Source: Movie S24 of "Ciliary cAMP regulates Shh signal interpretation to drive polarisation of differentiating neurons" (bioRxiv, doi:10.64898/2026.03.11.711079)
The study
The authors electroporate chick embryo neural tubes, culture slices of the trunk spinal cord and film newborn neurons live, testing how signalling through the primary cilium (Smo, GPR161, cAMP) relates to Gli activity, F-actin and cell shape.

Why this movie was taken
It is the carrier control (DMSO in the medium from the start of imaging) for slices treated with the Smo agonist SAG (20 μM). Neurogenin-2 was co-electroporated to promote neuronal differentiation. Left panel: merge of F-Tractin-GFP (green, labels filamentous actin) and, according to the printed label, mKate-GPI (magenta, cell membranes). Right panel: F-Tractin-GFP alone. Widefield z-stacks (40 to 50 sections, 1.5 μm apart) were taken every 5 min; the printed clock (h:min) runs from 0:00 to 6:35 over 80 frames. No scale bar is visible in the first and last frames, and the tissue orientation is not labelled.

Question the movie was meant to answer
Where is F-actin found in a differentiating neuron in carrier medium, and how do its distribution and the cell's shape and protrusions change over time?

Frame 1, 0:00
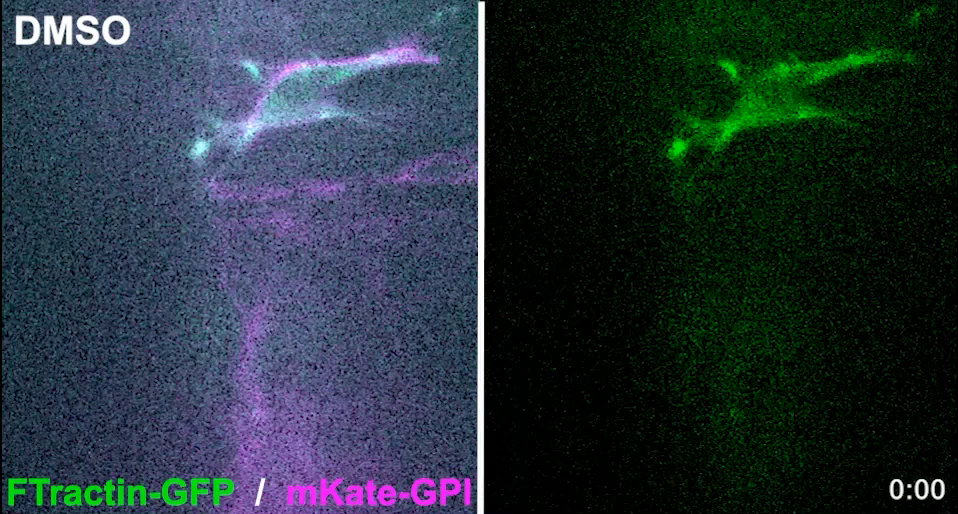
The spinal cord slice contains newborn neurons, which normally leave the cell cycle near the ventricle, move their cell body toward the basal side, withdraw the apical process and grow an axon [PMC7252506]. Actin filaments drive this remodelling: cortical actin under the membrane holds or contracts the soma, while actin at process tips powers protrusion. In other work, Smo activation moves GPR161 out of the primary cilium and lowers ciliary cAMP, and the study asks whether such signalling also reaches actin. Here DMSO alone shows the baseline without the agonist; neither marker reports cAMP or Gli activity.

At the start, one neuron is already multipolar. F-Tractin fills its soma moderately and concentrates along the margins of two long, tapering processes that point the same way, into the tissue. On the opposite side the cell has short protrusions, two of them ending in compact F-actin-rich spots, probably active tips, though retraction remnants would look similar. mKate-GPI outlines the upper margin and process most strongly. Neighbouring membranes carry mKate-GPI with little F-Tractin; one thin process runs from deep in the tissue to the boundary beside a label-poor region. That boundary is probably the basal surface, because the soma of a differentiating neuron lies next to it and its long processes point away from it; the stronger upper process is then a candidate apical process. Without an orientation label both names stay provisional.

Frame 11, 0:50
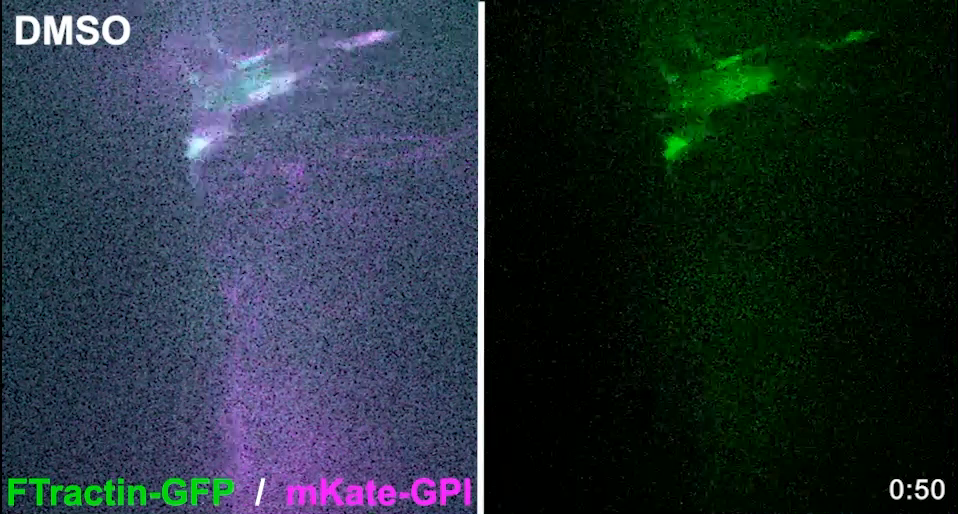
The neuron is simplifying the side facing away from the boundary while exploring actively along the boundary. The lower of its two long processes is withdrawn within about 25 minutes: F-actin gathers at its base, the process shortens to a wisp, and the soma rounds off there with an F-Tractin-rich margin. Local actomyosin contraction would fit, but myosin is not labelled. The upper process persists but shortens modestly and thins near the soma; a fine F-actin filament that it pushes out from its tip by 0:20 is gone by 0:30, and F-actin is now clearest in its distal part. This is what a withdrawing apical process would do, if the boundary is basal.

On the opposite side, the actin-rich spots change shape within 5–10 minutes. One, at the far corner of the soma, splays into fine spikes by 0:15 and then shrinks to a thin spike. Another protrusion lengthens along the boundary until about 0:40, then is shortened to a compact F-actin-rich tip by 0:50. This supports active, exploratory protrusions over passive remnants.

The soma shifts toward the label-poor side, but no farther than the tissue around it drifts, so it shows no clear migration of its own.

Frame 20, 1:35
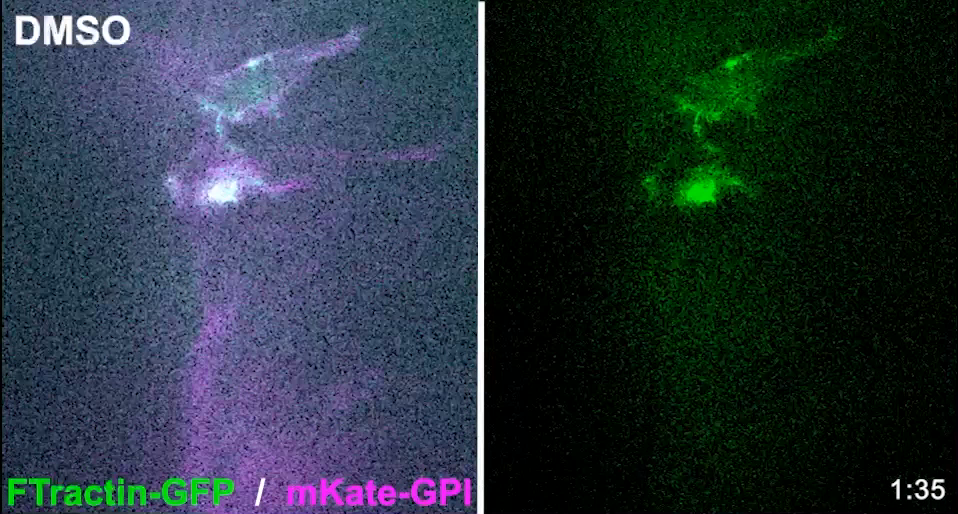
The neuron is turning one of its exploratory protrusions into a large, motile process, probably a nascent axon with a growth cone. The compact tip seen at 0:50 spreads along the boundary by 1:00, joined to the soma by an F-actin-rich neck. By 1:10–1:20 it has opened into an arc along the boundary, with finger-like extensions pointing into the tissue. F-actin then concentrates on that inner side by 1:30 and forms a dense mass by 1:35, as a thin mKate-GPI-labelled projection points inward. This redistribution fits local actin assembly during growth cone steering, although contraction could also compact the mass.

The neck loses F-actin but a thin, broken strand remains at 1:35, so a connected process is likelier than a separate cell, without being proven.

The soma's F-actin becomes more marginal. The upper process persists, and its tip brightens around 1:20–1:30 then fades, showing transient actin enrichment without clear extension.

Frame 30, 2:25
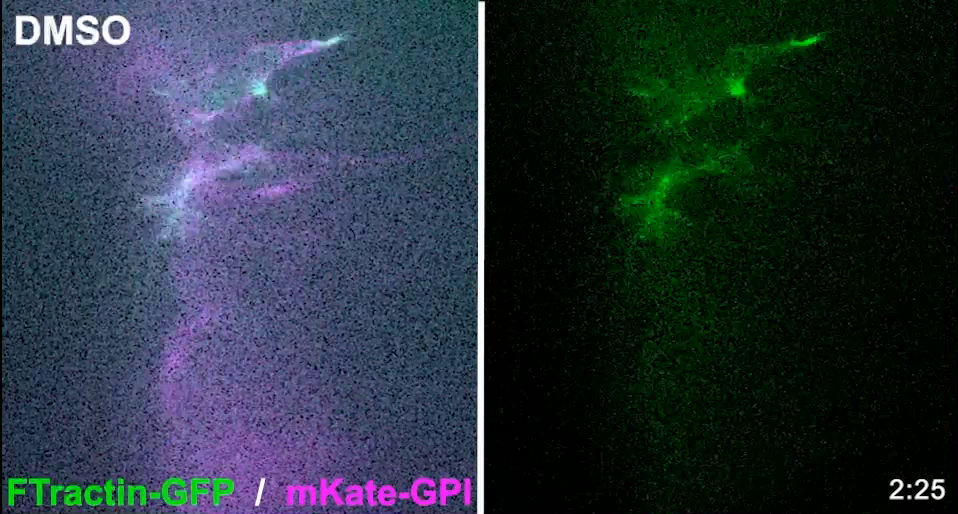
The putative growth cone turns its compact actin mass back into a spread, branching structure. F-actin stays dense through 2:00, first with a spike along the inward mKate-GPI projection (1:45), then with spikes toward both the tissue and the boundary. By 2:10 the mass has dispersed and the process reaches slightly farther along the boundary. At 2:25 fine distal fingers splay there while a separate arm points inward. This suggests that actin is disassembled and rebuilt where protrusions are being tested; local contraction followed by relaxation could contribute. The earlier inward projection keeps mKate-GPI with little F-Tractin, so it may be a less active branch or a neighbour's membrane.

The soma and growth cone now belong clearly to one cell: from about 2:00 to 2:15 mKate-GPI marks a continuous membrane neck between them, with F-actin collected at its soma end around 1:55–2:00. The neck is hardly visible at 2:25, so it thins or leaves focus rather than widening into a trunk. From 2:05 F-actin also marks the soma's inner edge. The upper process persists, its tip enriched intermittently without clear extension.

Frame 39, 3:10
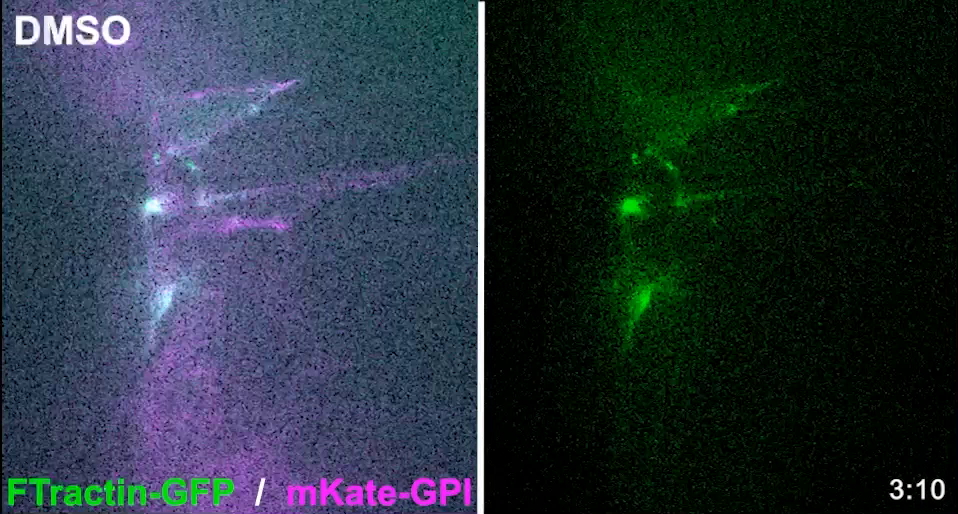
The putative growth cone advances along the boundary and separates into two F-actin-rich domains. Dense actin reaches the leading end by 2:40, spreads into fingers around 2:50, then forms a tapered, wedge-like tip by 3:10, farther along than the shift of the soma can explain. Behind it, a second focus builds from about 2:50 and becomes compact by 3:10, with a faint strand to the tip. Local actin assembly at the tip would fit growth; the rear focus could be a contractile or adhesive site or branch point.

The inward arm first lengthens, its F-actin drawn out into a thin strand that reaches deepest around 2:40–2:50, and then loses actin from its far end until little is left by 3:10, as a tested and abandoned branch would. The mKate-GPI-labelled process that continues deep into the tissue here is probably a neighbour's: a process lay at this level before the arm formed, so the arm may have been exploring along it. Actin beads between soma and arm at 3:10 may be another short-lived protrusion. A weak mKate-GPI link between soma and rear focus persists, in keeping with one cell.

In the soma, the inner-edge focus disperses after 2:40, leaving weak marginal F-actin; the upper process persists.

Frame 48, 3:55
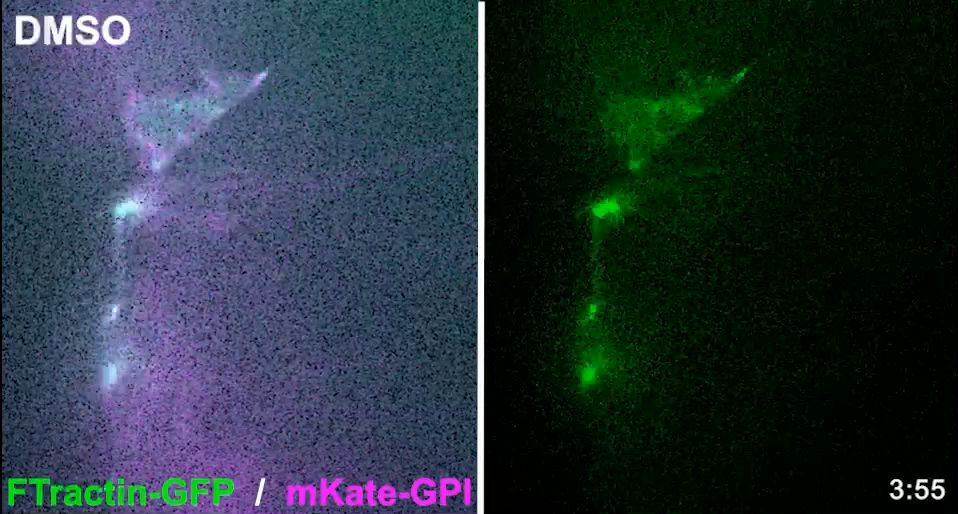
The neuron is now extending what is very probably its axon: the growth cone moves on along the boundary and leaves a thin shaft behind it. The advance comes in a step. The growth cone holds its ground while its F-actin spreads by 3:20 and throws out short spikes in several directions at 3:30; it then moves forward as that actin becomes diffuse around 3:40, so the distance from rear focus to tip grows by some 40% by 3:55, when actin condenses at the new tip. Repeated actin assembly and disassembly would fit this pause and step, though the diffuse phase may partly be defocus.

The rear focus barely advances along the boundary, so the F-actin-poor shaft between it and the tip lengthens; a small actin spot appears along it from 3:50. This focus is therefore more likely a bend, branch point or adhesion site than a second growth cone.

Inward, a short F-actin strut brightens at 3:20 and is gone by 3:30, and the mKate-GPI-labelled projections fade, consistent with withdrawal or loss of focus. From 3:40 the soma tapers toward the rear focus with F-actin at its point, strengthening the single-cell reading. The upper process persists, slightly shortened after 3:30.

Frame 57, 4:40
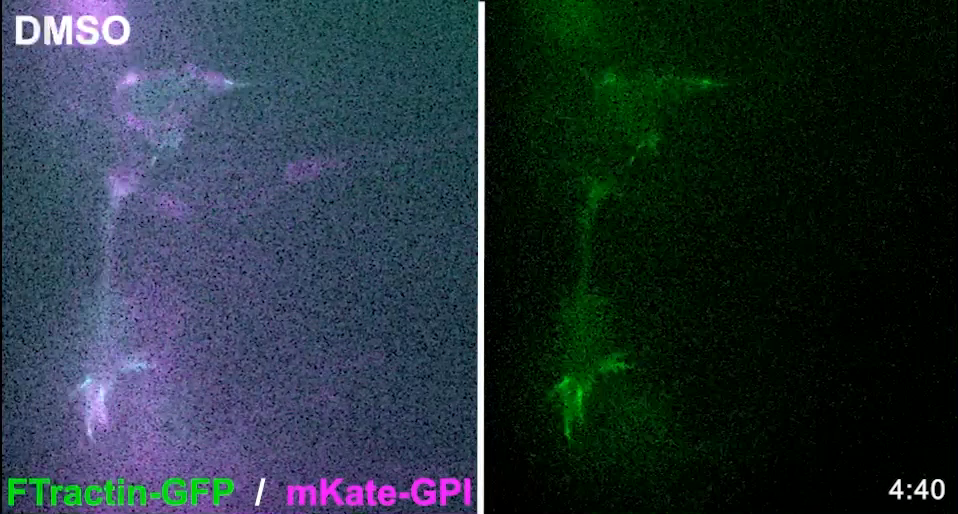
The probable axon lengthens and its growth cone branches, while F-actin shifts from the rear focus to the leading end. The distance from rear focus to tip grows by about a third, most of it by 4:20, and then the growth cone slows and explores. By 4:20 an F-actin-rich arm points into the tissue beside the leading spike; actin disperses briefly at 4:25, then splits into parallel fingers and an arm that persists to 4:40. This fits filopodial actin bundles testing two directions, though no turn has occurred.

The rear focus loses its dense F-actin by 4:20 but keeps mKate-GPI, so its actin was temporary on a membrane swelling or bend that outlasts it. The shaft's actin spot also disappears, and the shaft becomes a continuous, weakly labelled strand, widening behind the growth cone.

The soma's F-Tractin dims, partly perhaps from defocus. Its upper process shortens with an enriched tip, then thins to a fine point. The soma's taper withdraws; a new actin-bearing protrusion reaches toward the rear focus without clearly joining it. The membrane neck seen earlier is not visible now, so it has become very thin or left the focus rather than marking two cells.

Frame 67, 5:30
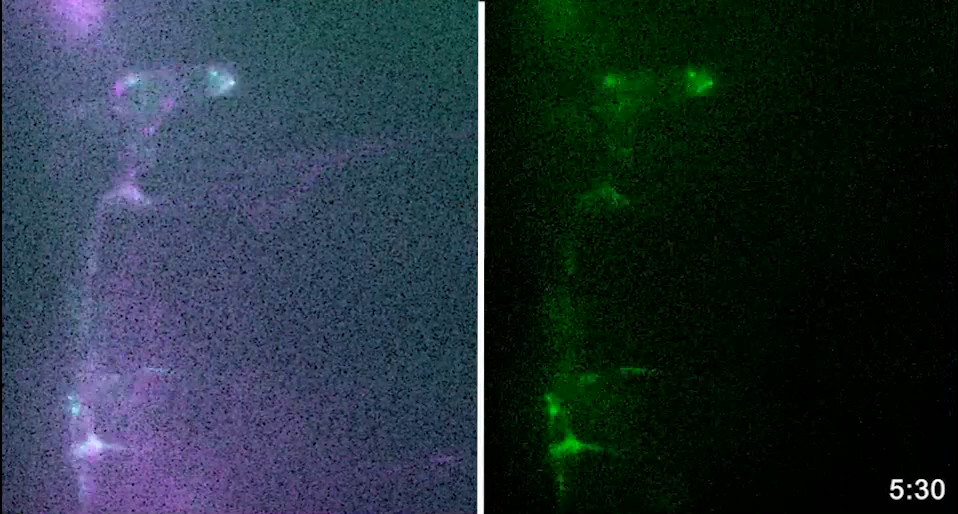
The neuron pushes its probable axon farther along the boundary, with a sudden leading spike, while the inward arm loses most of its actin. At first both domains are active: the arm condenses by 4:50, then grows prongs into the tissue through 5:15, while paired actin bundles persist at the leading end. Within about five minutes the arm then dims to thin strands, leaving an isolated streak by 5:30. Leading actin instead gathers at the front by 5:20, and within the next five minutes a thin F-actin spike shoots out along the boundary as far as the edge of the field, beside a short inward spike. By 5:30 the long spike has lost much of its F-actin, though some mKate-GPI still marks it. Such a fast, short-lived spike fits a filopodium built on an actin bundle. Disassembly in one branch and assembly in the other would fit, though defocus may contribute to the arm's loss.

The soma's earlier protrusion disappears, and from about 5:15 to 5:30 an mKate-GPI-labelled neck, poor in F-actin, again joins the soma to the rear swelling, in keeping with one cell. The upper process changes from a fine point to a blunt, slightly shorter, F-actin-rich end, consistent with retraction or local contraction.

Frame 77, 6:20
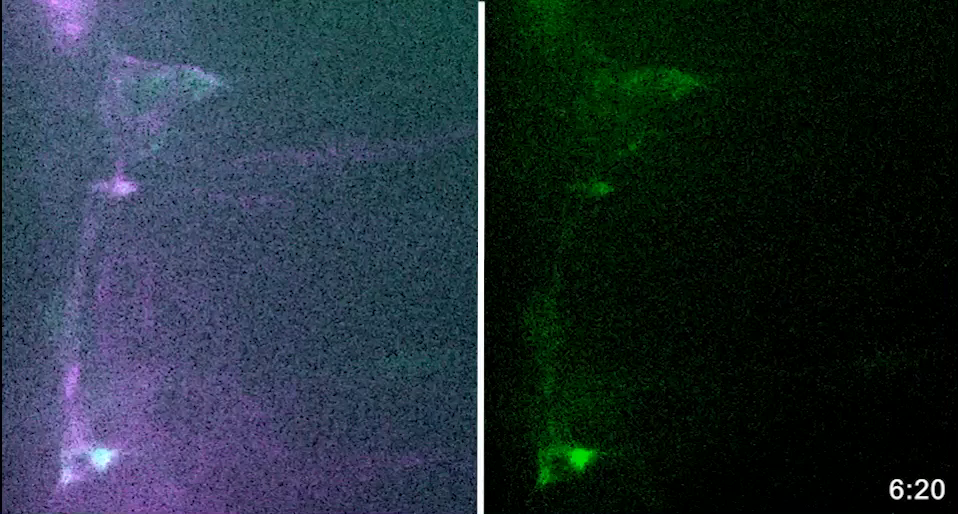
The growth cone rebuilds and then drops its inward arm, and becomes a fork farther along the boundary. From 5:35 to 5:40 a continuous, curved F-actin bundle fills the arm again; the arm then thins and by 5:55 has collapsed to a focus at its base. That focus fades by 6:10, leaving an F-actin-poor shaft that keeps mKate-GPI, so membrane outlasts actin, as at the rear swelling.

At the leading end the long spike is gone by 5:40; a shorter, F-actin-rich prong replaces it by 5:45 and then fluctuates without net advance. The fork's long, thin prongs shorten and thicken by 6:05, and by 6:20 F-actin is densest in a compact mass on the inner prong. Filament assembly or contraction there could explain this; no turn is visible.

The soma becomes a triangle tapering into the neck, where actin spots appear around 5:50–6:05, further supporting a single cell. F-actin flickers at the blunt upper process, bright at 6:15 and weak at 6:20, when the process ends in a point without clear extension.

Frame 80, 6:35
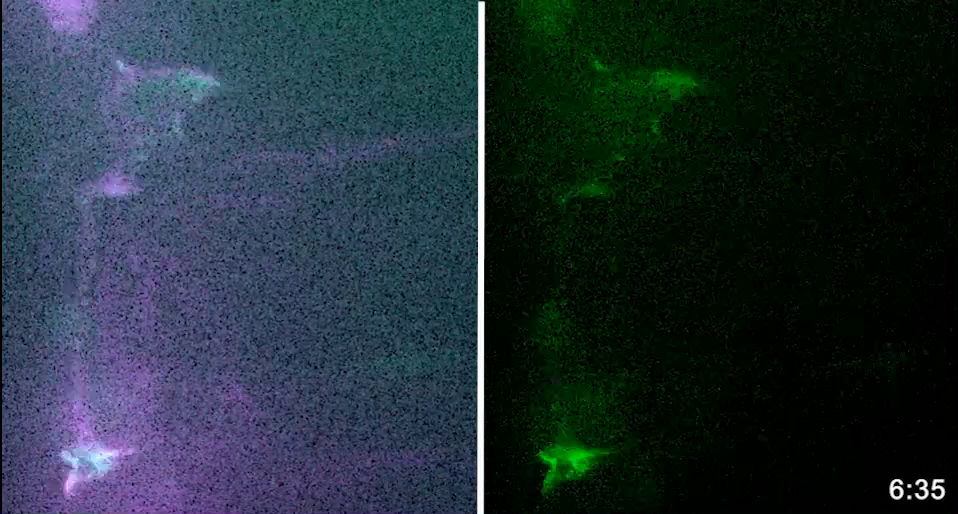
The growth cone takes apart its compact actin mass and rebuilds it as a spread, spiky structure, without gaining much ground. The inner mass stays dense at 6:25 while the leading prong briefly lengthens. By 6:30 the mass has opened into two F-actin-rich limbs joined at their base, and by 6:35 actin radiates into an inward spike, a short spike toward the boundary and the leading prong, whose tip carries mKate-GPI but less F-Tractin. This repeats the earlier cycle of condensing and spreading; filament turnover or relaxation after contraction could explain it.

In the soma F-actin flickers at the boundary-side corner and at the tip of the persistent process, dimming between 6:25 and 6:35. The neck stays weakly labelled, while the rear swelling keeps strong mKate-GPI with little F-actin.

In carrier medium, then, the neuron extended a probable axon along the boundary, with F-actin mostly at exploring tips and only transiently elsewhere. An axon growing along the boundary, and a process that shortened on the tissue side, make the basal reading of the boundary and the apical reading of that process more likely, though neither is labelled.

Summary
A newborn neuron changes shape by assembling actin where it probes its surroundings, and by contracting or dismantling it elsewhere. At 0:00 this cell was multipolar, with F-Tractin in the soma and concentrated along process margins and in short tips. By 0:25–0:50 it had withdrawn one long process, while its soma moved no farther than the drifting tissue. Between 1:00 and 1:35 an exploratory protrusion became a probable growth cone with a dense F-actin mass, and around 2:00–2:15 a continuous mKate-GPI neck tied it to the soma. An inward arm lengthened until about 2:50 and was then abandoned. From about 2:25 the tip advanced along the boundary, pausing until 3:30 and then stepping forward; by 3:55 a thin, F-actin-poor shaft lay between tip and a rear focus. The tip advanced most before 4:20, then explored in several directions at less than half the pace. A second inward arm formed by 4:20, lost its actin by 5:30, refilled by 5:40 and collapsed by 5:55; at 5:25 a brief F-actin spike shot to the edge of the field. The persistent process shortened by about half. At 6:35 the growth cone was spread and spiky, its compact mass reopened.

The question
The movie answers this largely, for one cell. In carrier medium, F-actin is strongest at exploring tips, and transient at soma corners, the process tip, the rear focus and the neck; the shaft is poor in it (3:55, 5:30). The cell goes from multipolar (0:00), through a compact growth cone near the soma (1:35), to an angular soma with a long probable axon ending in a spiky growth cone (6:35). Untreated and ethanol-carrier neurons filmed in the same study show similar actin-rich, changeable tips. The limits are one neuron, no orientation or scale, no axon marker, a soma–axon link that is clear at 2:00–2:15 but thin or out of focus at other times, and a growth cone close to the edge of the field from 5:25. Dimming in the soma may include defocus or bleaching. One control alone, without its SAG counterpart, cannot show an effect of Smo or cAMP.

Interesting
1. The growth cone repeatedly condenses and spreads its F-actin (compact 1:35, spread 2:10–2:25, compact 3:55 and 6:20, spread 6:35). This could reflect alternating contraction and assembly during steering. The cycling is fairly certain, its cause is not. Test: faster confocal imaging with a myosin reporter, and myosin II or Arp2/3 inhibition.

2. The rear swelling stays near where the growth cone first formed, close to where a neighbour's process meets the boundary, while the tip moves on. It loses most of its dense F-actin by 4:20, regains some around 5:40–6:00, and keeps mKate-GPI to 6:35. It may be an adhesion or bend where the axon turned along the boundary, or a latent branch site (moderate confidence). Test: label adhesion proteins, laminin and microtubules, sever the shaft, and film longer.

3. The persistent process shortens while its tip intermittently gains F-actin, notably at 5:30. It is probably a withdrawing apical process, which would make the boundary basal (moderate confidence): newborn chick spinal neurons place their soma basally, retract the apical process and extend the axon there [PMC7252506]. In that work the process tip carries the rebuilding cilium. Test: mark ventricle, basal lamina, centrosome and cilium, the last also locating the Smo-responsive compartment.

